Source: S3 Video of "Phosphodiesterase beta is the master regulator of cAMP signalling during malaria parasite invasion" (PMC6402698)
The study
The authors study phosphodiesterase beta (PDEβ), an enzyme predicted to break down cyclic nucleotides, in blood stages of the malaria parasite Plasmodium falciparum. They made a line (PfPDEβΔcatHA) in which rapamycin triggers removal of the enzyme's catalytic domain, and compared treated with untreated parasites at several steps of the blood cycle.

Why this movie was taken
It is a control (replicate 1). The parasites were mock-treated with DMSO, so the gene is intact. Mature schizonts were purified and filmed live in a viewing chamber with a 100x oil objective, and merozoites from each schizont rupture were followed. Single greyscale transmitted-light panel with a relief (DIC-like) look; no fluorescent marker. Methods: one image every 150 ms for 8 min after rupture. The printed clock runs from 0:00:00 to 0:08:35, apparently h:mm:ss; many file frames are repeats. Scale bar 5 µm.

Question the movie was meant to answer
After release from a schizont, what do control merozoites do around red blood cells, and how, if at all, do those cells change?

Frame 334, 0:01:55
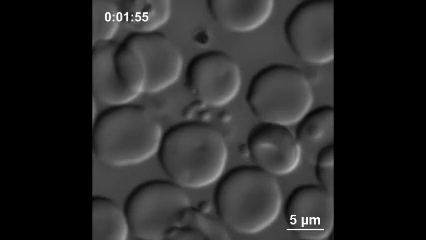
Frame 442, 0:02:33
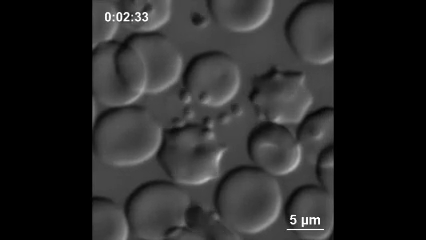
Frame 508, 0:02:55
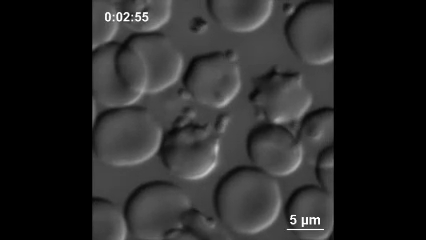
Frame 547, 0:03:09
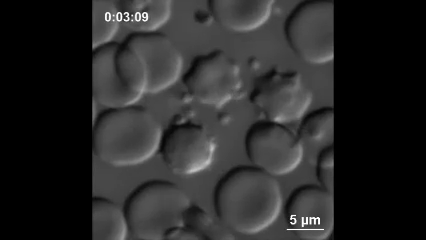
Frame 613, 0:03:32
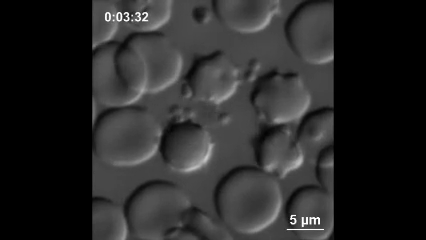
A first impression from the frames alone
A pre-existing cup loses its hollow before any spike forms. Frames: the crescent hollow is sharp at 2:40, faded by 2:55 and almost absent at 3:09, while the outline stays mostly smooth. Corners appear at about 3:16-3:25. Established: adding lipid to the outer leaflet drives red cells along the stomatocyte-disc-echinocyte sequence. Inference: this cell passes through that sequence, so the host membrane change may begin roughly 30 s or more before spicules show. Cup-shaped cells could then give an earlier readout of parasite discharge than spiking does, and onset times scored from spikes would be late. Slow tipping of the cup is the main alternative.

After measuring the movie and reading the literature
Cup-shaped red cell flattens before growing spikes
In a malaria control movie, one bowl-shaped red blood cell lost its hollow before spikes appeared, and a dimpled cell in a second movie did the same, but two other dimpled cells spiked while still hollow.

Two tests needed for the proposed cause, 3D membrane imaging and a reporter of parasite secretion, cannot be run on these movies. The test of repetition was run and came out mixed: of 7 hollow red cells that spiked, 2 clearly lost the hollow first, 3 were partial or confounded, and 2 were against.

The named cell does what the first reader saw. Its hollow contrast was about 82 grey levels in the first minute, half by 160-165 s and nearly gone by 185 s. An independent concavity measure crossed from hollow to slightly domed at about 185 s. Corners appeared at about 197-200 s and spikes grew quickly after. One part of the outline was noisy from 160 s, so a slight earlier change there is not excluded. Neighbouring cells stayed constant, ruling out focus and display effects. The loss began earlier than reported: concavity halved at 80-95 s, as a merozoite touched the rim, and then fell again from about 150 s.

Tilting is unlikely but not excluded. The bright ridge faded almost in place and the cell widened by about 7% in both directions, as an opening cup should.

In the second control movie a dimpled cell repeated the order: hollow until about 347 s, spikes at 370-380 s. But another cup in that movie was hollow until its spikes formed, and a small cell in the first movie grew spikes while still hollow. The knockout movies had no clear cup-shaped responder. Loss of the hollow is therefore a possible prelude in some cells, not a dependable clock. What is seen is the order of shape changes in two cells; the cause, the lipid mechanism and parasite entry into the named cell are untested.

The source paper counts deformation, spiking and invasion per rupture and does not, in the text, Fig 4 or S4 Fig examined, time spikes or mention cups. Its conclusions do not depend on spike timing.

The nearest paper opened, a light-sheet study, already reports that host cells start towards the spiky form during internalisation, much earlier than thought; video work gives a 20-60 s lag and proposes lipid in the outer leaflet. What remains is a small addition: a naturally cupped host that opens out first, and does not regain its cup by the end of the movie. Searches of openly licensed abstracts found no such report.

Verdict: confirmed in the named cell, one clear repeat, two clear exceptions; a new case of a known kind.

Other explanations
1. Tipping or rolling of the cup, about 15%. Against: ridge does not sweep across, outline stays near-circular and grows in both axes; a flipped cup should keep its hollow in DIC, which mainly reads optical path (established optics). Not excluded without 3D; S4 right shows that cells do rotate.
2. Mechanical opening by merozoite contact, about 10% as the main cause, and a likely contributor. For: the first halving of concavity, 1.62 to 0.82, coincides with contact at 80-95 s. Against: the main fall at 150-190 s has no visible pushing merozoite, though one beneath could be hidden.
3. Swelling or ion change, below 5%. Pure sphering should shrink the diameter; it grew. Volume not measured.
4. Focus, drift, scaling or compression, below 2%: controls stable.
5. Contact with the spiking cell above: low but not excluded; it touches the cell from about 2:20.

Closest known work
PMC8206130 (Geoghegan 2021; passages opened), nearest. Lattice light-sheet 4D shows reduced volume rising as the vacuole forms; the authors say that red cells begin the biconcave-to-echinocyte transition during internalisation, much earlier than thought, and discuss rhoptry lipid and bilayer balance. Same: host shape changes before visible spikes. Left as new: the order of cup loss then spikes in an already cup-shaped host, seen in one cup plus one dimpled cell.
PMC4344246 (Weiss 2015; passages opened): echinocytosis 20-60 s after internalisation; rhoptry lipid in the outer leaflet proposed. Same lag and idea; no cup readout in passages found.
PMC3515438 (P. yoelii/P. falciparum time-lapse; passages opened): spiking 30-70 s after internalisation; no cup loss found.
PMC6474605 (stomatocyte-discocyte-echinocyte model; abstract only): the generic sequence, without parasites.

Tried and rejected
Focus/drift/contrast artefact: rejected.
'Hollow is always lost first': rejected, 2 of 7 against.
My first by-eye reading that the central S3 cell kept its hollow at spike onset disagrees with the concavity fit, which turns negative at about 95-100 s, before roughening at about 150 s; its baseline is confounded by merozoites (0.58, sd 0.95), so it is scored unclear.
S3 upper right: concavity falls 0.71 to about 0.2 before corners at about 125-130 s but reaches zero only at about 138 s: partial.
S4 top: plane-detrended interior sd did not fall below its starting level (2.2 to 3.4-7.1), because merozoite contact added texture; the signed concavity does fall.
S4 left: detrended sd falls 17.2 at 354 s to 8.9 at 378 s with slit still visible near corners: partial.
Automatic roughness in a check was unreliable; in a check it still jumps in three control cells where arcs meet neighbours, so only arcs with a flat baseline were used, checked by eye. S4 times are interpolated between the first and last printed times.

